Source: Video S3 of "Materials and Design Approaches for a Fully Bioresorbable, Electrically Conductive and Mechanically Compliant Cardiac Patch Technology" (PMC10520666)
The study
The authors build a cardiac patch (BCEP) from a serpentine molybdenum mesh on an elastic polymer (POCO), and test its mechanics, biocompatibility, electrical conduction and effect on heart muscle cells.

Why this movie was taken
It is part of a comparison of cell contraction on the BCEP and on plain, non-conductive POCO (a separate movie). This file is the BCEP condition, according to its caption number and the supplement list. Cardiomyocytes differentiated from human induced pluripotent stem cells were partly dissociated with trypsin, seeded as single cells and small clusters, and cultured for 7 days. No pacing is described. Green is fluo-4 AM, a dye for cytoplasmic calcium that is brighter when calcium rises. Single panel, widefield imaging reader (Cytation 5); the methods give 0.1 s between frames for 10 s. Scale bar 200 µm. No clock is printed, and the position of the mesh is not marked in the frames.

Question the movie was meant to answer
Do the cells and clusters on the patch show calcium changes or contraction over time, and how does their timing compare between separate regions of the field?

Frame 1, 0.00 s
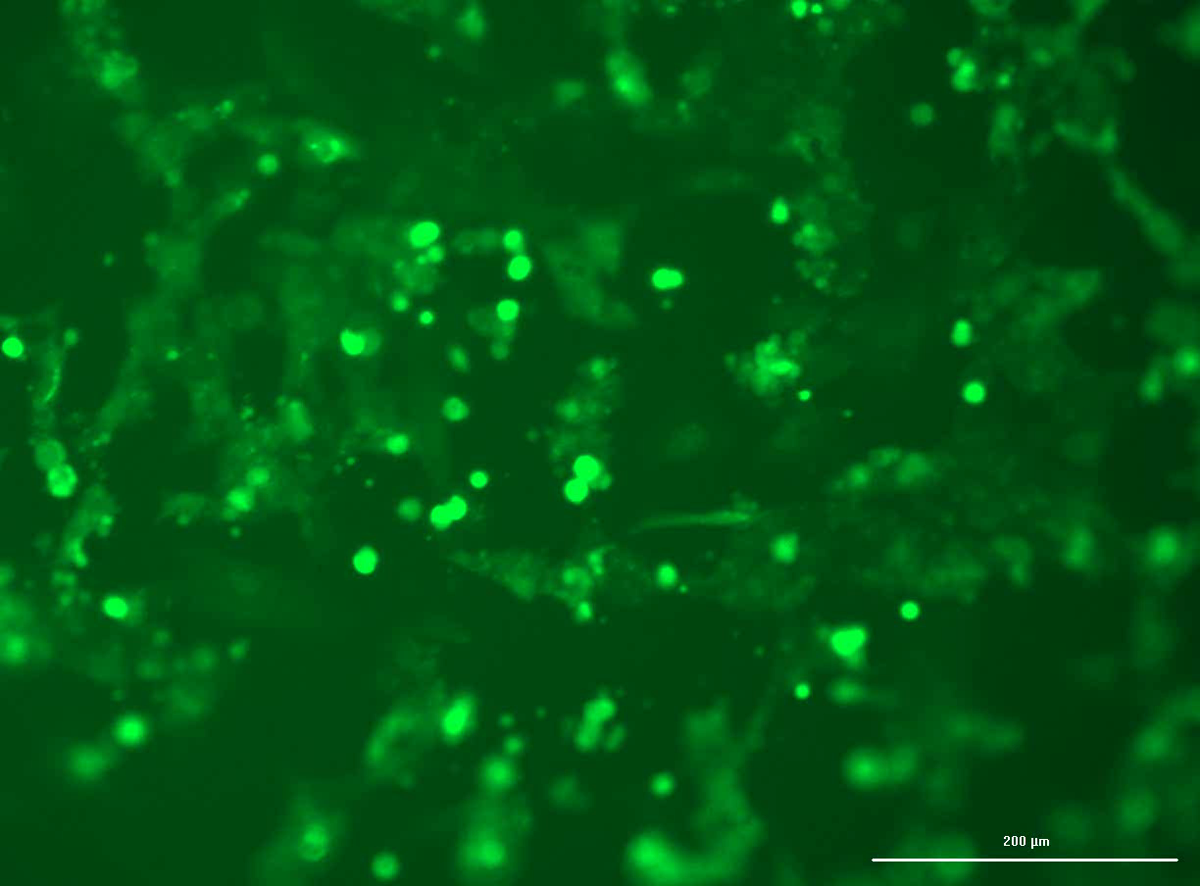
These are human iPSC-derived cardiomyocytes, seven days after seeding as single cells and small clusters, listed as the conductive molybdenum-mesh patch. No dark serpentine mesh track crosses this field, so the cells seen here either lie away from the mesh or are on mesh-free polymer. In a beating cardiomyocyte, an action potential opens L-type calcium channels, and the entering calcium triggers release from the sarcoplasmic reticulum through ryanodine receptors. Cytoplasmic calcium then rises within tens of milliseconds, engages the myofilaments, and falls over several hundred milliseconds as SERCA and the sodium-calcium exchanger clear it. Immature iPSC-derived cells often fire spontaneously, and gap junctions pass the excitation between touching neighbours. Without pacing, the test is whether separated groups flash and shorten, and whether they do so together.

At this moment the cells form a patchy, incomplete network: spread, dim sheets and a few elongated cells, with cell-poor gaps between them, so continuous cell-to-cell conduction across the field is not assured. Dim fluo-4 in the spread cells fits low, diastolic calcium, but one frame cannot establish the phase of a beat. Scattered rounded cells, roughly 10–20 µm across, are far brighter, some saturated; they are probably poorly attached or injured cells with sustained high calcium, although their thickness and dye loading also raise the signal. A saturated cell could not show a further rise. Brightness alone therefore does not identify active myocytes; changes over time will.

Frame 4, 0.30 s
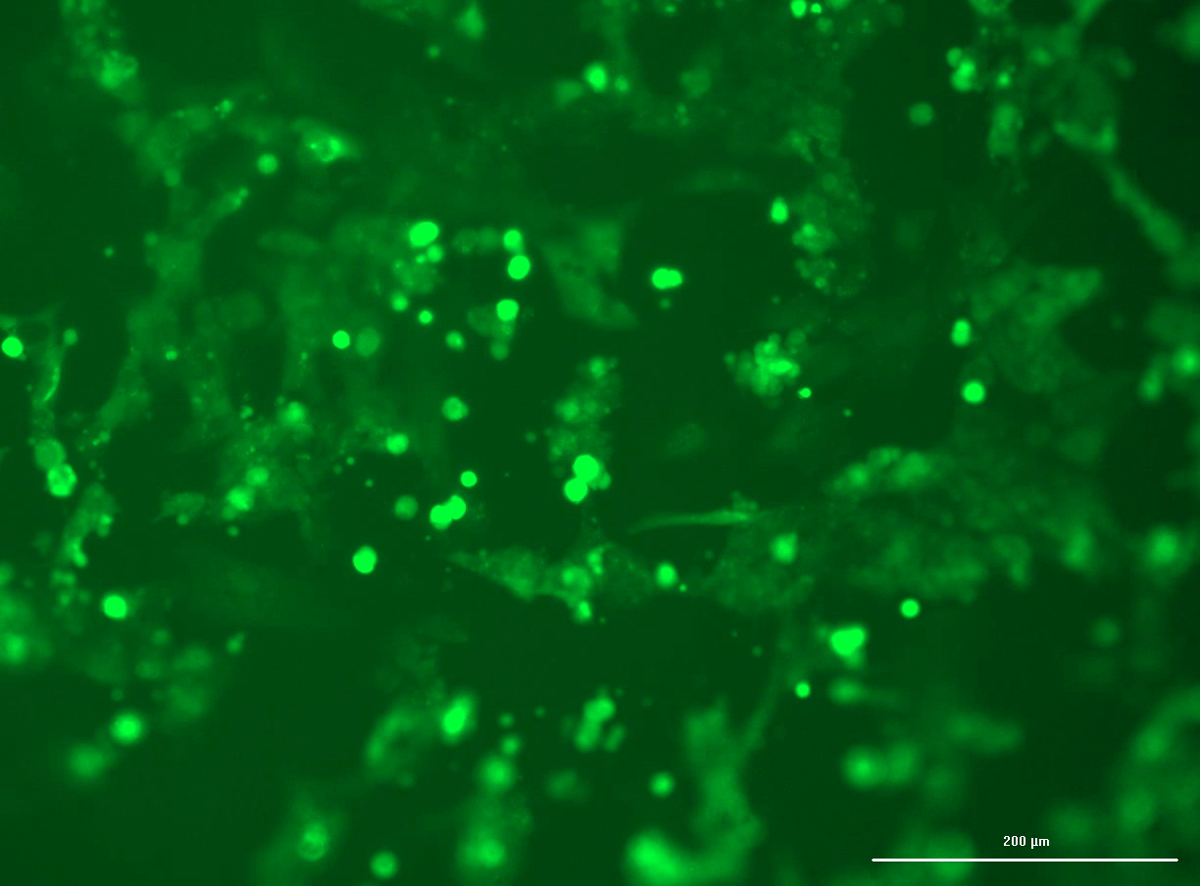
A calcium transient is starting in the right-hand network of spread cells. Fluo-4 is flat until 0.2 s and then jumps together, within one 0.1 s sample, in the sheets, the branched process below them, the spread group beside the elongated cell and the cells at the far edge. This fits excitation opening L-type channels and triggering sarcoplasmic release, though neither step is imaged. The sheets farther left, about 600 µm from that edge, have barely begun to rise, and the ring-shaped group low in the left half has not started. So the order is already visible: the right-hand side leads.

The obvious motion is separate from this. A rounded cell near the top and a blurred one toward the lower right travel about 18 and 22 µm in 0.3 s, in nearly equal steps that start before calcium rises and continue through it. A few left-central rounded cells jump 5–7 µm in the first 0.1 s and then creep, while most cells stay put. These cells are probably loose and carried by fluid, rather than pulled by shortening muscle.

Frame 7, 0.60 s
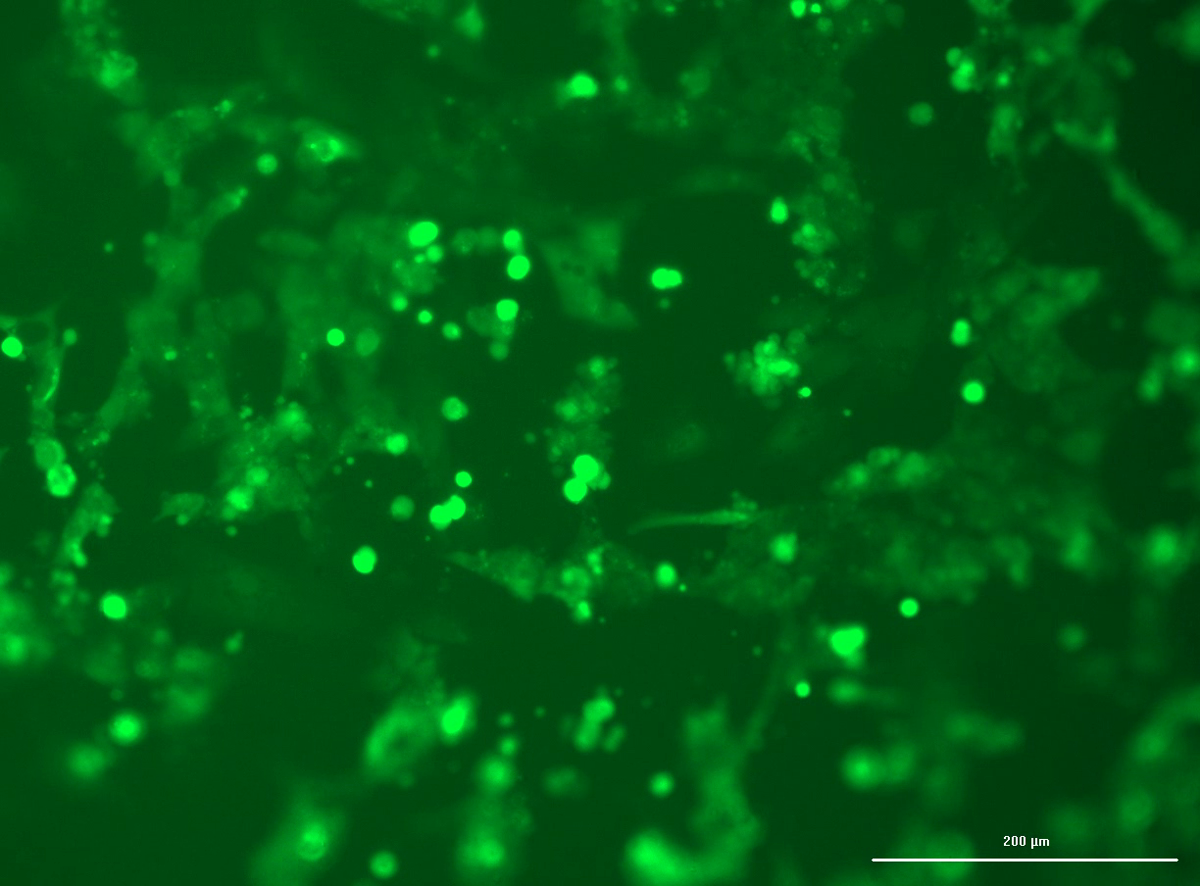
Excitation now reaches the rest of the field in order. The left-hand sheets and the cells at the lower left jump between 0.30 and 0.40 s, about 0.1 s behind the right-hand network, and the ring-shaped group with the cell below it follows last, half-risen near 0.50 s and peaking at 0.60 s. By then the right-hand sheets, which peaked at 0.3–0.4 s, are already falling as calcium is cleared. A crossing of roughly 600 µm in about 0.1 s means an effective speed under 1 cm/s if the route is direct, whereas a confluent rat cardiomyocyte layer conducts at about 15 cm/s [PMC10920281]. The network is patchy, so a winding path through narrow or weakly coupled bridges is a likely reason. The ring group's lag of about 0.25 s suggests an even poorer link, though it could also be firing on its own; one beat cannot decide.

The attached tissue shows no clear shortening. The loose rounded cells keep sliding smoothly, about 11 µm for the one near the top and 19 µm for the lower-right one, with no pause or reversal when calcium peaks, so they do not report contraction.

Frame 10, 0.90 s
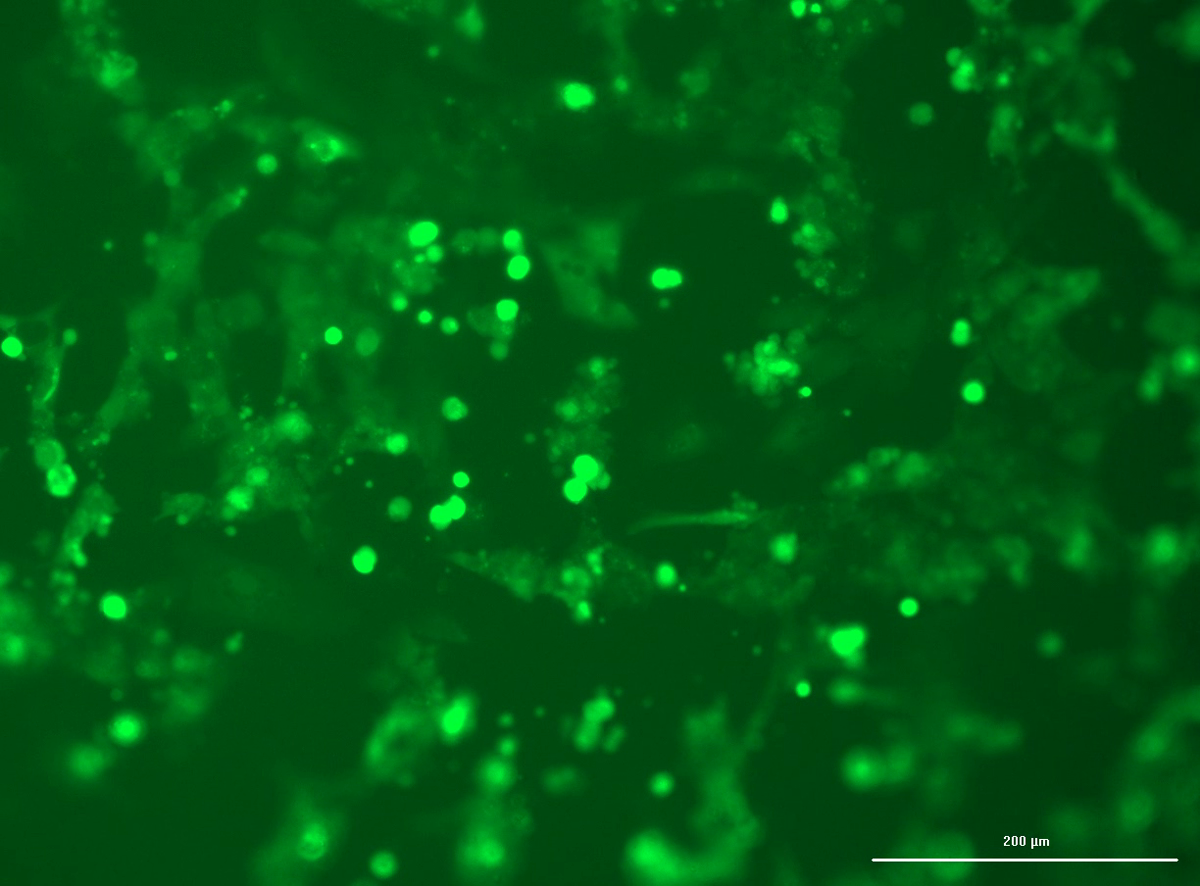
The tissue has moved from activation into recovery. Fluo-4 falls steadily in every group that fired: the ring-shaped group loses about half of its rise between 0.60 and 0.90 s, and the left-hand and right-hand sheets, which fired earlier, are further along. No new group lights up. This fits SERCA and the sodium-calcium exchanger clearing calcium more slowly than it was released. The decline is incomplete at 0.90 s, so these cells have probably not yet reached diastolic calcium.

The attached sheets keep their outlines while calcium falls, so I see no relaxation stroke to match it. The motion is in the loose rounded cells: the one near the top drifts about 7 µm and the one toward the lower right about 15 µm, in small steps across all 0.3 s, while left-central ones creep 2–4 µm. They continue the travel they had before and during the calcium rise, only more slowly, which fits fluid carrying weakly held cells better than recoil of stretched tissue.

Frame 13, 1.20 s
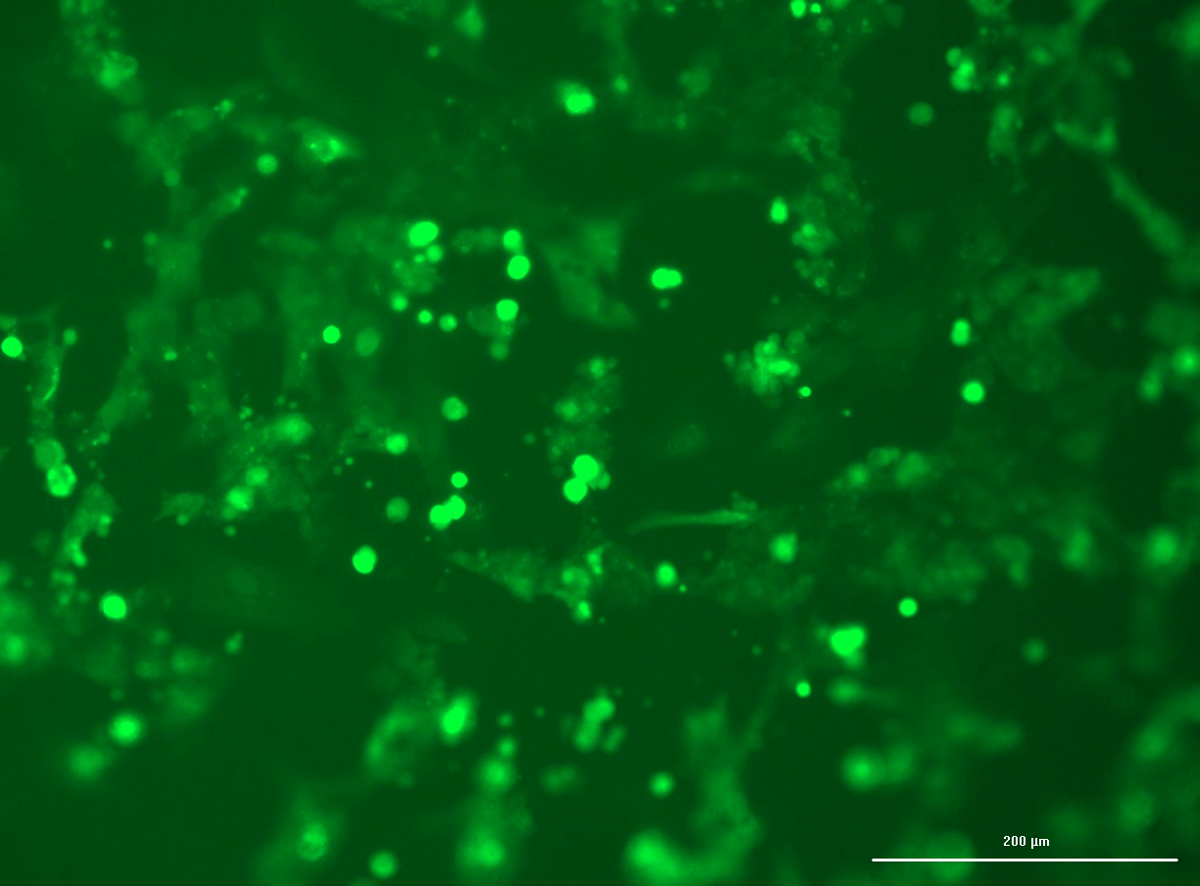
The cells stay in late recovery, and no separate group starts a new calcium transient. Fluo-4 keeps sliding down in all the groups that fired, most clearly in the later-firing ring-shaped group, which gives up about another quarter of its rise. The slowing decline is what is expected if SERCA and the sodium-calcium exchanger are clearing the last of the released calcium. Whether these cells have reached their diastolic level can't be read from so small a change.

The drift of the loose cells also slows: the rounded cell near the top moves about 4 µm, against 7 µm in the previous 0.3 s, the blurred one toward the lower right about 11 µm, against 15 µm, and left-central ones creep 1–2 µm. Cells at different places losing speed together suggests that a flow in the medium is dying down.

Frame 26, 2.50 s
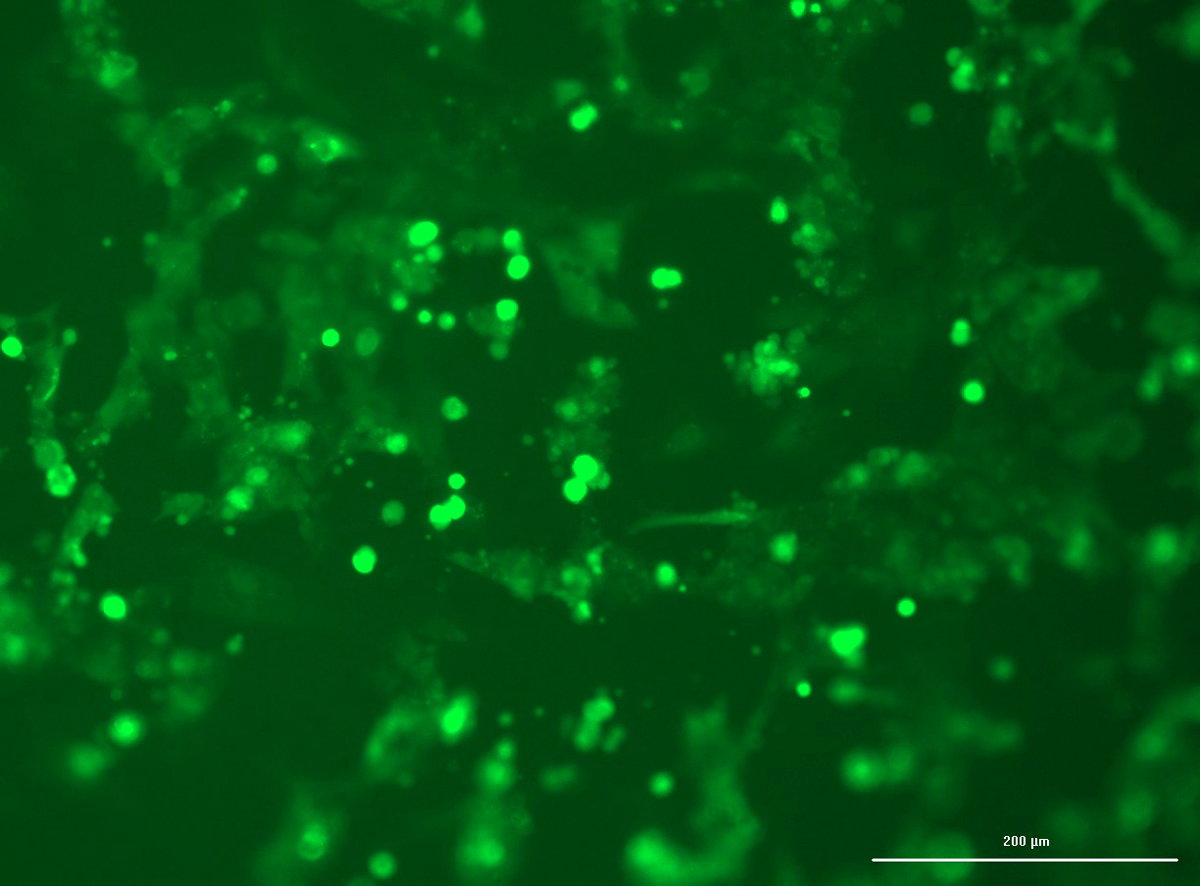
The network fires a second beat in this interval, in the same order as the first. Fluo-4 jumps in the right-hand network at about 1.45 s, 1.2 s after its first rise, then in the left-hand sheets and lower-left cells at about 1.53 s, and last in the ring-shaped group at about 1.78 s. Each rises within 0.1–0.2 s and decays over several hundred milliseconds, so by 2.50 s all are back in diastole. A repeat with the same sequence makes separate, unrelated pacemakers unlikely: an impulse probably enters from the right-hand side and spreads across. The ring group's lag has grown from about 0.25 to 0.33 s, which hints that its link recovers slowly between beats.

The attached sheets show no visible stroke with this beat. The loose rounded cell near the top slides another 11 µm, uncovering a dimmer cell that stays put, and the lower-right one travels about 24 µm. Both move one way throughout, at falling speed, so this is transport by fluid and not contraction.

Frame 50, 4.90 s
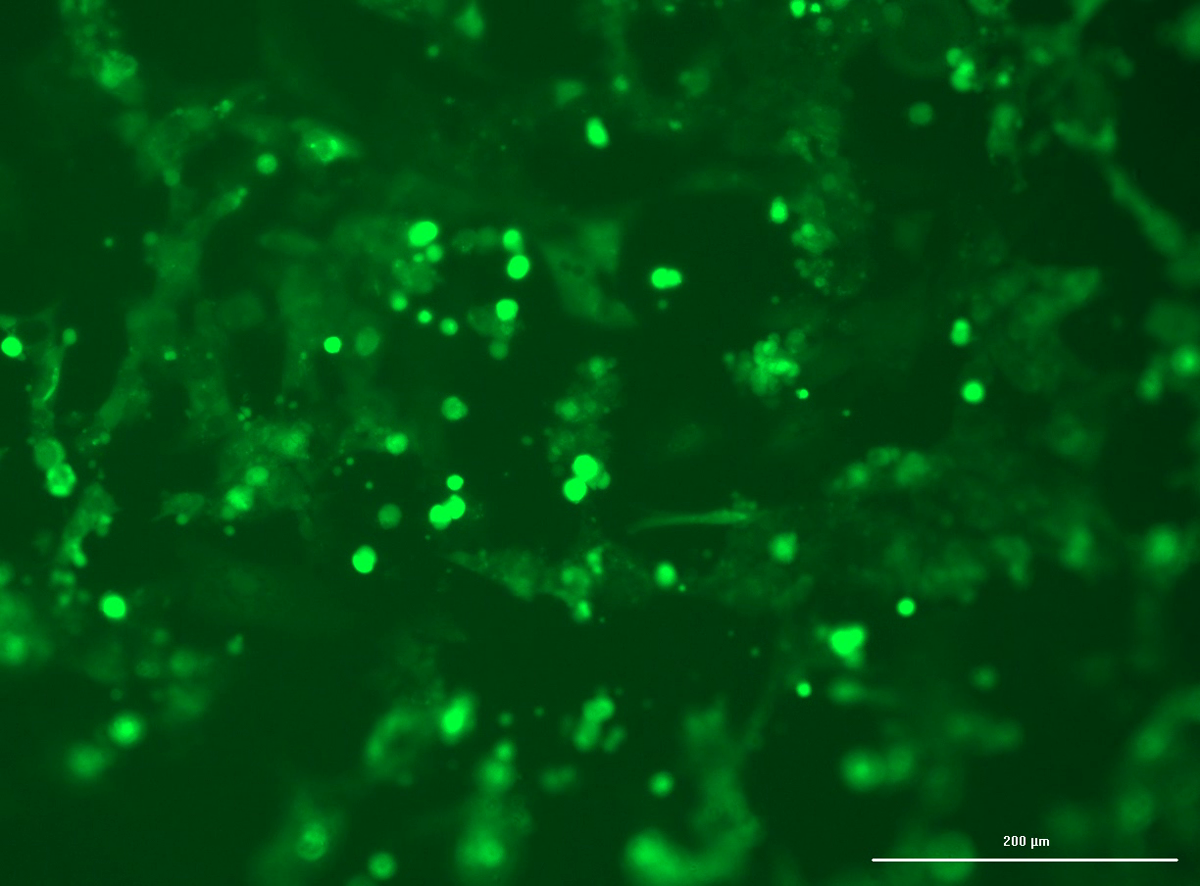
The right-hand network keeps a regular rhythm, firing at about 2.62 and 3.78 s, so its beats are close to 1.17 s apart, near 50 per minute. The left-hand sheets follow both beats by less than 0.1 s. The ring-shaped group answers the first at about 3.00 s, now 0.38 s late, and then misses the second altogether: its fluo-4 goes on falling through 3.8–4.2 s. Its lag grew over three beats, about 0.25, 0.33 and 0.38 s, before the failure. That is a Wenckebach-like pattern, as when a delay in the atrioventricular node lengthens until a beat is blocked [PMC5494380]. It suggests a weak bridge that has not recovered fully when each impulse arrives, although membrane voltage is not imaged. At 4.90 s the whole network is again in diastole. Slow dimming of cells and cell-free gaps alike, probably bleaching, runs beneath these beats and is not falling calcium.

The loose cells slow further. The one near the top turns and travels about 14 µm in 2.4 s, and the lower-right one about 13 µm, against 11 and 24 µm in the preceding 1.3 s. They never return, which fits decaying flow.

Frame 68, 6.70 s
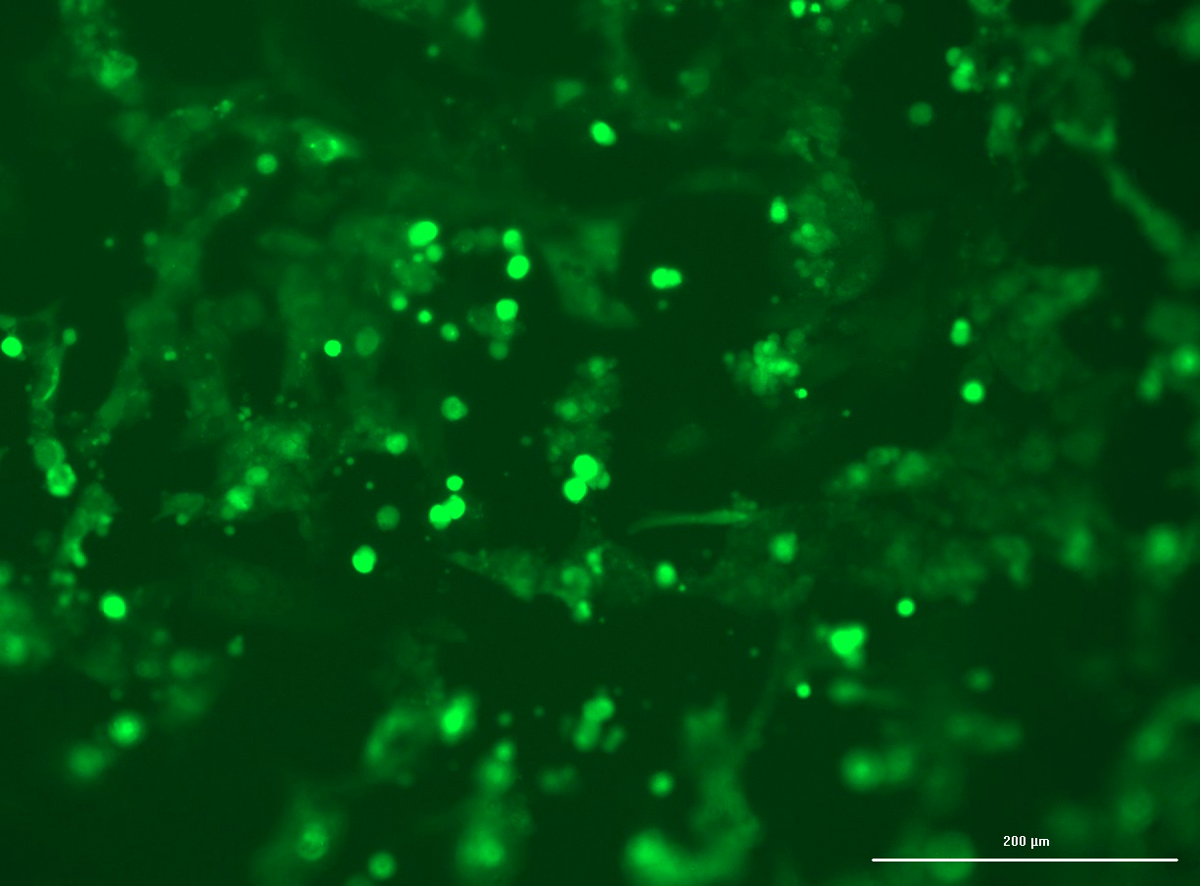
Conduction to the left side now starts to fail. The right-hand network fires at about 4.95 and 6.08 s, on its rhythm. At the first beat the left-hand sheets follow at about 5.05 s and the ring-shaped group at about 5.27 s. At the second, fluo-4 rises in the right-hand network up to the spread group beside the elongated cell, while the left-hand sheets, the lower-left cells and the ring group all stay at rest. So one side of the field beats without the other. A weak link between them probably failed to recover in time; the left-hand cells were still excitable one beat earlier, so cell death is not the reason.

A faint ring about 60–70 µm wide, most likely an out-of-focus floating cell or debris, also crosses the upper-right cell-poor gap and passes onto the neighbouring granular group at roughly 80–90 µm/s. Its steady, one-way path doesn't fit a calcium wave confined to connected cells, and its light can mimic local brightening. Near the surface, drift has nearly stopped: the rounded cells near the top and toward the lower right each move only about 3–4 µm. Flow probably persists mainly higher up.

